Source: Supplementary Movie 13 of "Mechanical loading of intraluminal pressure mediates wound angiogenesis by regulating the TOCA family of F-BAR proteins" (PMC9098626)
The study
The authors ask how mechanical forces from blood flow, especially the pressure inside a vessel, affect the growth of new vessels during wound repair. They use zebrafish and a microfluidic "on-chip" model in which human umbilical vein endothelial cells (HUVECs) grow as hollow branches into a fibrin-collagen gel. Hydrostatic pressure can be applied inside the branches (intraluminal), in the surrounding gel (extraluminal), or both.

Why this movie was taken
It belongs to a set recording the immediate response of branch shape to each kind of pressure. From the order in which the text cites the movies, this one should be intraluminal pressure alone, applied by raising the liquid level in a connected syringe; the supplied caption does not confirm this. Branches were grown with VEGF for about 3 days. Single-panel, label-free grey DIC view, no fluorescent marker. The methods give 10 frames per second for such recordings; the movie's playback timing and the moment of loading are not stated, and no clock is printed. Scale bar 50 µm.

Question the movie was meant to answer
Does the shape of an endothelial branch change when the pressure is applied, and if so how and how quickly?

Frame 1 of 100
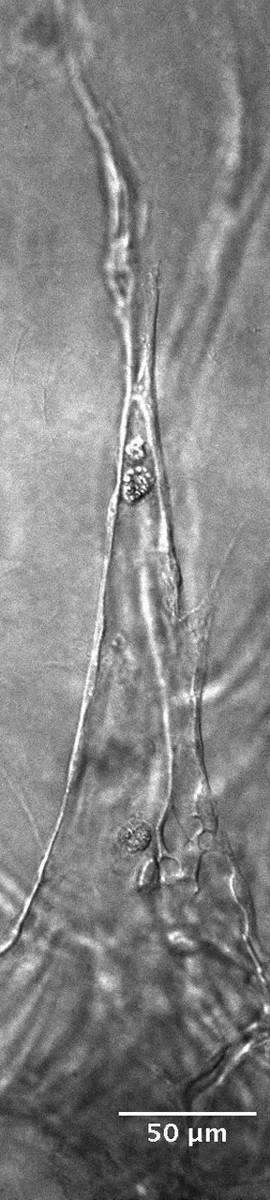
This is a HUVEC sprout, a hollow branch whose thin endothelial wall separates a fluid-filled lumen from the fibrin-collagen gel. Over about three days VEGF has drawn it out of the parent vessel, with tip cells invading the matrix while the cells behind them stay joined and enclose the lumen. At any moment its calibre reflects a balance: pressure inside pushes the wall outward, while gel stiffness, pressure in the gel, cortical actomyosin tension and cell-cell junctions resist. The experiment probably raises the luminal side alone, asking whether the wall yields and how fast. Passive stretch should follow loading within seconds; remodelling by migration or division would take far longer.

Here the branch is a long, narrow cone. Its two wall profiles diverge from a pointed apex to a base roughly 90 µm wide, and slender cell processes continue ahead into the gel. The long wall on one side is thin and smooth; the opposite side is more irregular, with kinks, folds and fine protrusions, so it may hold slack membrane or overlapping cells. Granular round bodies near the apex and base are probably detached or dying cells in the lumen, useful as fluid markers if they move. Whether pressure is already on cannot be told from one frame.

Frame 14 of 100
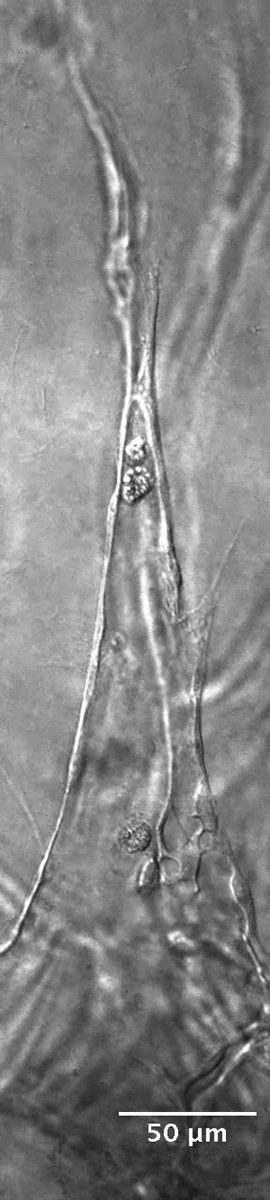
The branch holds its shape, so the forces across its endothelial wall appear balanced over this interval. Both wall profiles keep their positions from base to apex, and the kinks and folds on the irregular side neither smooth out nor deepen, so any slack there has not been taken up. The granular bodies also stay essentially in place, giving no sign of fluid surging into this blind-ended lumen, though they would be poor flow markers if they are stuck to the wall or wedged in the narrow tip.

The simplest reading is that loading has not yet begun and this is the resting calibre. A steady pressure already in place, or a wall and gel too stiff to yield visibly, would look the same. If the recording rate of 10 frames per second applies here, only about 1.3 seconds have passed, too little for cell migration or remodelling to show, so the stillness of the tip processes says nothing about whether they are active.

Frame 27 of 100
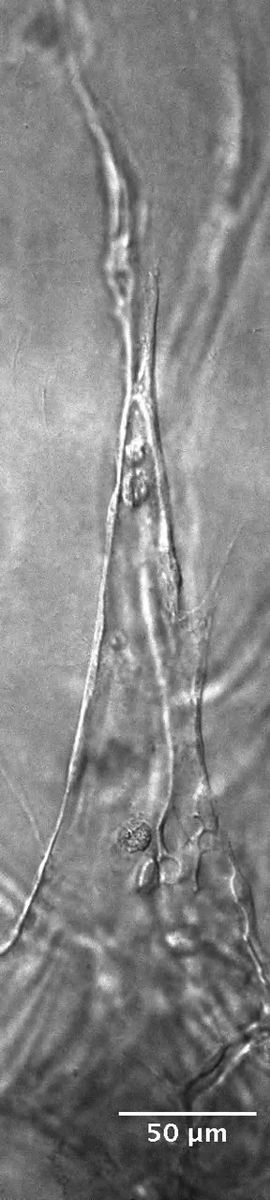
The endothelial branch has not lastingly widened, but its lumen is now disturbed. Both walls twitch outward together by about 0.2-0.4 µm, around frames 19-22 and again at 26, then fall back almost to their starting positions. Movement of opposite walls in opposite directions is a pulse in calibre, which shaking of the whole field would not produce. The kinks and folds near the base keep their slack, so nothing is yet holding the wall stretched.

From frame 16 the granular bodies at the apex smear into streaks along the branch axis, sharpen partly and smear again, while the basal body and the cells in the wall stay crisp. The apical bodies are probably being rocked to and fro by luminal fluid faster than the camera can freeze, and the basal body may be quiet because it is stuck. Compression could smear fine grain, but should not pick one direction and one place so consistently. Handling of the syringe just before or during loading is a plausible cause, although nothing in the frame marks it. With no net travel toward the tip, this is agitation and not yet inflow.

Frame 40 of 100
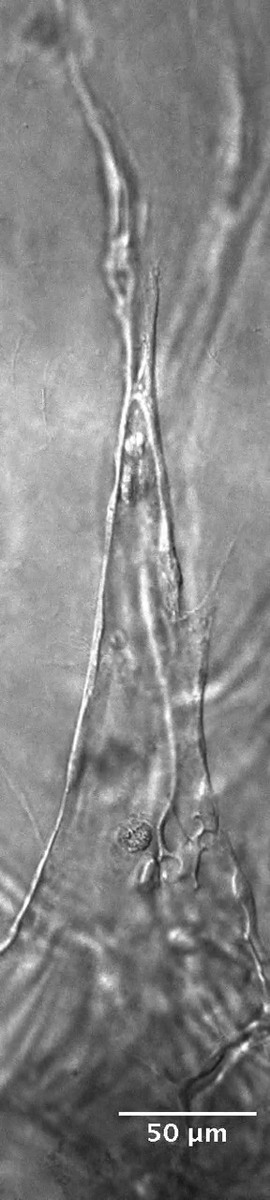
The endothelial branch begins to yield in this interval: its two walls part, so net outward load has risen. From about frame 32 each wall starts a small, jerky outward movement that no longer fully reverses, and by frame 40 the irregular wall above the basal folds lies nearly 1 µm further into the gel and the smooth wall about half a micrometre the other way. The lumen there is about 1.3 µm wider, some 3%, and just behind the apex it has also gained a little over half a micrometre. Opposed movement along the whole tube fits inflation and argues against stage drift.

The apical bodies still streak along the axis, and they now also travel roughly 1.5-2 µm toward the tip, while the basal body stays put. Fluid entering the blind end would carry them that way, though the widening walls may simply be releasing them. The basal folds are hardly altered, so the first yielding uses little of their slack. The smooth onset with small pulses on top suggests pressure being raised by hand over a second or so, not switched on at once, but the loading step itself is not marked.

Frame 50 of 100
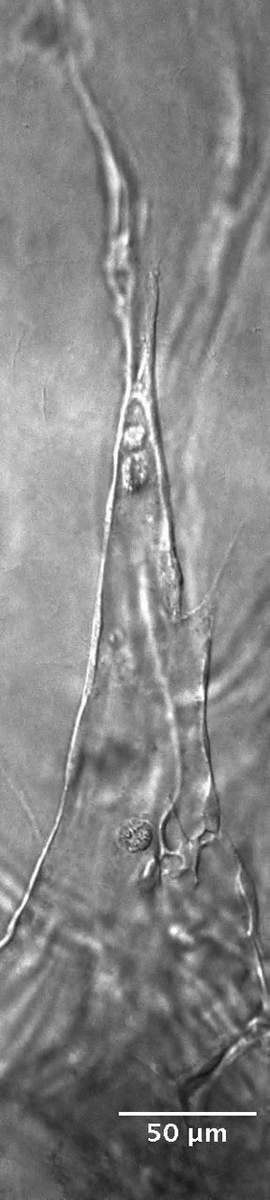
The endothelial branch is now widening clearly along its whole length, so net outward load is outrunning the resistance of wall and gel. The irregular wall moves about 1.5 µm further into the gel both above and below the basal folds, and the small loop of membrane at the folds flattens as it is drawn outward, so slack is probably being taken up together with any stretch of the wall. The smooth wall moves the opposite way by about 0.5-1.5 µm, and the narrow lumen just behind the apex widens by about 1.2 µm. Opposed movement again argues against stage drift.

The apical bodies slide about 2.5 µm toward the tip and still streak along the axis, while the basal body barely moves. This is the fastest travel so far and coincides with rapid widening, as expected if fluid enters the blind end, although the widening tip could also free them to move. At 10 frames per second, this happens within about a second, which fits passive wall and gel mechanics better than migration. Luminal loading is probably under way, but with no marked loading step the cause remains inferred.

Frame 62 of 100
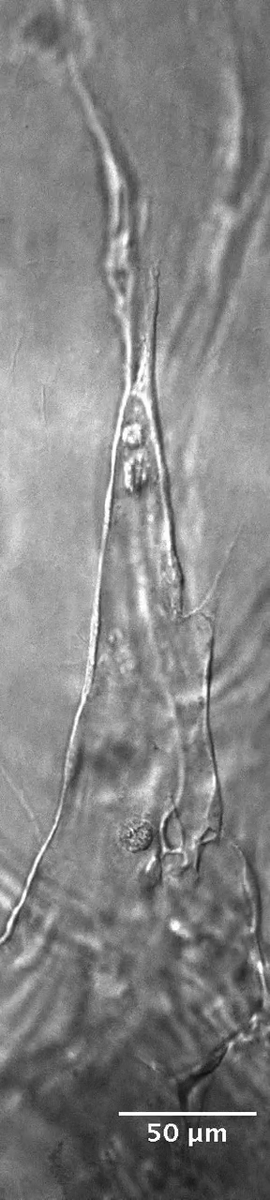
The endothelial branch keeps widening, so its wall is still yielding to net outward load. The irregular wall moves a further 1-2 µm into the gel above and below the basal folds, and the segment below them rounds into an outward bow. The smooth wall shifts the other way by about 0.5-1 µm, including its stretch beside the apex. The narrow lumen behind the apex widens by about 1.3 µm, proportionally more than the broad base, and its rounded blind end moves about 1 µm forward. The tip is therefore being inflated too; a gel that carries much of the load would let narrow and wide parts open in similar proportion, whereas a free-standing tube of even wall would strain most where it is widest.

The fold network is reshaped, not abolished: a thin strand swings to enclose a narrower loop, consistent with slack being redistributed as the attached wall is drawn outward. The long internal ridge moves outward with the irregular wall and blurs, perhaps because it lies on a surface leaving the focal plane as the lumen deepens.

The smaller apical body creeps about 1 µm more toward the tip, while the larger and basal bodies hardly travel, so inflow is possible but unproven.

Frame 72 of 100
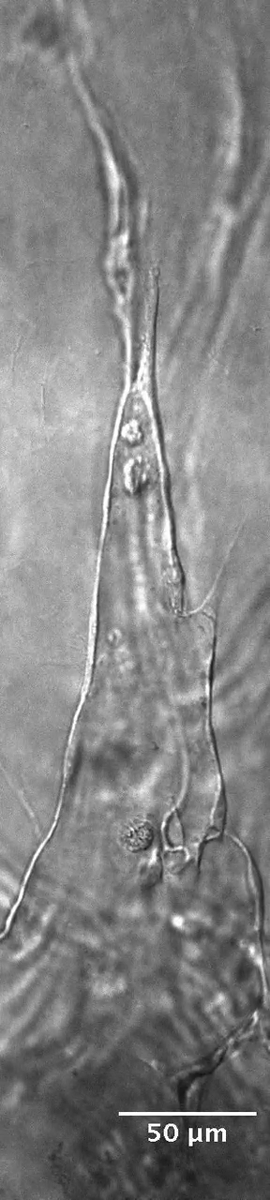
The endothelial branch continues to widen along its whole length, so net outward load is still exceeding the resistance of wall and gel. The irregular wall beside the folds advances about 1.5 µm further into the gel, and the bow below them moves out by about 1-2 µm, with no plateau. The smooth wall moves outward too, by about 1 µm or more at the base and beside the apex but only about 0.4 µm along its middle. The lumen behind the apex gains about 1.1 µm and its blind end rounds forward by about another micrometre, while the processes ahead of it hardly shift. The lumen is thus expanding into the tip without the tip cells advancing.

Gradual yielding could mean that pressure is still rising, or that a viscoelastic, fluid-filled gel is slowly giving way; without a pressure trace these cannot be separated. A bright spot near the base moves about 1-2 µm sideways and tipward, probably on a surface carried by the deformation. Lower on the bowed wall, bright material separates along its inner edge, perhaps overlapping membrane opening, though changing focus could contribute.

The folds persist, so slack is not exhausted. The smaller apical body moves about 1 µm nearer the tip and leaves the larger one behind, so the two part as the lumen opens; the basal body hardly travels.

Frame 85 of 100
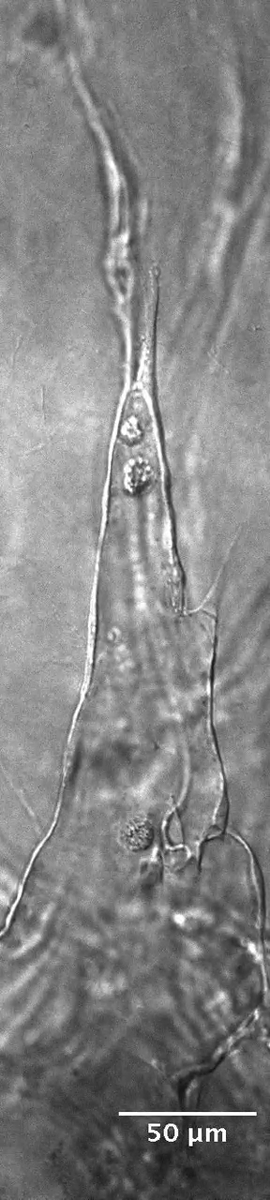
The endothelial branch is still widening, but at less than half its previous rate, so wall and gel resistance is probably coming close to balancing the outward load. The irregular wall above the folds and the basal bow each move about 0.5-1 µm further into the gel, mostly early in the interval, compared with 1.5-2 µm over the shorter one before. The smooth wall adds about 0.3-0.7 µm, and the lumen behind the apex about 0.6 µm. The branch does not recoil, so the load appears to persist. This slowing fits a viscoelastic wall and gel nearing a new calibre, although a pressure rise that is levelling off would look the same.

The larger apical body regains its round, coarsely granular look as the axial streaking stops, so the luminal fluid is probably coming to rest at the same time as the wall. The smaller body settles a little under 1 µm nearer the tip.

Inside the outline, a blurred band beside the irregular wall breaks up between one frame and the next, and texture in the gel just outside changes with it, so this is more likely image refreshing than a change in the endothelium. The basal folds remain, so slack is still not exhausted.

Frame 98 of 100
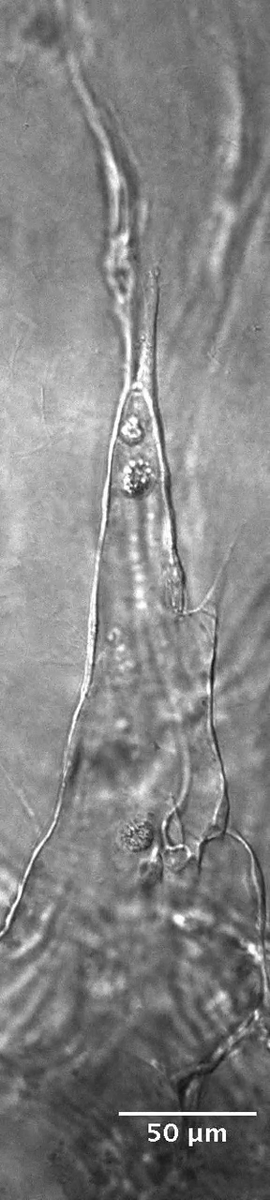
The endothelial branch now holds its wider shape, so wall and gel resistance has probably come close to balancing the outward load. Both walls, the basal bow and the apical lumen keep their positions to within about 0.2 µm. The granular bodies stay sharp and almost still, apart from a drift of about half a micrometre by the larger one away from the tip, so luminal fluid is no longer being shaken or driven visibly.

The wall does not recoil, which suggests that pressure is being maintained, though a slow or irreversible gel response could also hold this shape. Without unloading, elastic and permanent deformation cannot be separated.

Overall, the irregular wall of the basal half has moved outward by about 5-7 µm and the smooth wall by about 1.5-4.5 µm, nearly all between frames 32 and 85. The lumen is about 17-20% wider through its basal half and about 30% wider just behind the apex, where it is narrowest. If 10 frames per second applies, that took about 5 seconds, better suited to passive yielding than to migration or growth. The basal folds remain, so spare membrane is probably not exhausted.

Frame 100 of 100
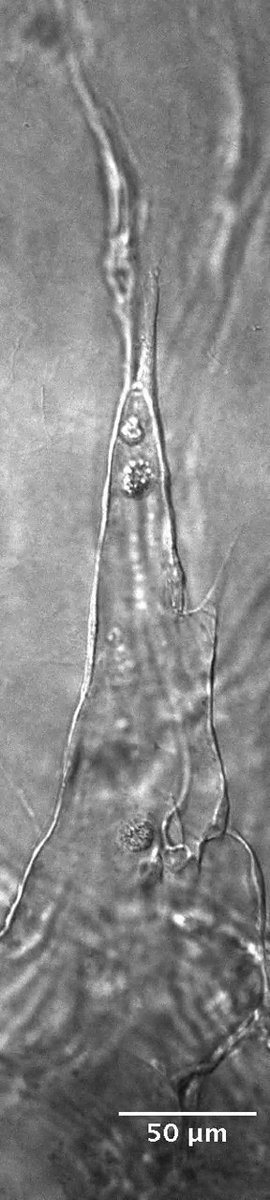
The endothelial branch does not visibly change over these last two frames: both walls, the basal folds and the granular bodies stay in place, and the apical bodies keep their coarse grain. At 10 frames per second this covers only about 0.2 s, so it adds little to the evidence for a plateau, and slow creep could still be continuing below what can be resolved.

The movie therefore ends with the branch still widened along its whole length, most in absolute terms in its basal half and most in proportion just behind the apex, with no recoil. An actomyosin contraction strong enough to narrow the branch again is not seen, but cells usually take longer than a few seconds to mount one, so its absence does not show that they fail to sense the stretch. Whether this strain later alters migration or elongation, for instance through stretch-sensitive channels or cortical actin, lies beyond this recording.

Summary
This HUVEC branch is a hollow, blind-ended endothelial tube in a fibrin-collagen gel. Luminal pressure pushes its wall outward, while gel stiffness, gel pressure, cortical tension and junctions resist. Calibre was steady to about frame 15. Between frames 16 and 30 the apical bodies streaked along the axis and both walls made brief outward pulses below half a micrometre, probably from disturbance of the luminal fluid. Lasting widening began at about frame 32, was half complete near frame 56, slowed after frame 75 and was nearly flat from frame 85, without recoil. The irregular basal wall moved outward by about 5-7 µm and the smooth wall by about 1.5-4.5 µm. The lumen became about 17-20% wider through the basal half and about 30% wider, from 17 to 22 µm, just behind the apex. Its rounded end advanced about 4 µm while the tip processes shifted only about 1 µm, so the lumen opened further into the tip without clear migration. Passive inflation, taking up slack and deforming gel, explains this speed better than migration or growth.

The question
Yes, the branch changes shape: it widens along its whole length, mainly through the irregular wall at the base and the smooth wall near the apex. Frames 1 and 14 show the resting shape, frame 40 early yielding, frame 62 the widening branch, and frames 85 and 100 the near-plateau. Widening takes about 5 s if 10 frames per second applies. The movie answers the question partly. Shape change is clear, and opposed wall movements argue against drift, but loading is unmarked, so delay and cause are inferred. Intraluminal pressure fits outward movement, yet a fall in gel pressure could look similar. In the next movie of the set, Supplementary Movie 14, a branch narrows by about 10% at mid-length, so the load there differs; this is compatible with luminal pressure here but does not prove it. No unloading is shown, so reversibility is unknown, and one focal plane cannot give volume.

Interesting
First, the irregular wall bows between points that move less: about 1 µm where a fine strand enters the gel and about 3 µm at the folds, against 5-7 µm between and below them. Adhesions or overlapping cells may restrain it there. I am confident of the shape, less of the cause; imaging VE-cadherin, integrins and collagen during loading, or cutting the strand by laser, would test it.

Second, the apical bodies begin streaking about 1.5 s before lasting widening, then move tipward, the smaller by about 7 µm and the larger by about 4 µm before easing back, and stop streaking as the wall settles. The basal body neither streaks nor travels far. Fluid being shaken and then entering the blind end would explain this, but widening may also release them. My confidence in fluid agitation is moderate and in net inflow low; fluorescent beads in the lumen with a pressure trace would test both.

Third, the lower part of the long internal ridge travels about 6 µm with the irregular wall while blurring, so it probably belongs to the upper or lower endothelial surface. It could be a fold or cell border unfolding as the lumen deepens, but defocus is possible, so confidence is low. Fast three-dimensional imaging of membrane-labelled cells, with unloading, would show whether folds provide reversible spare membrane.

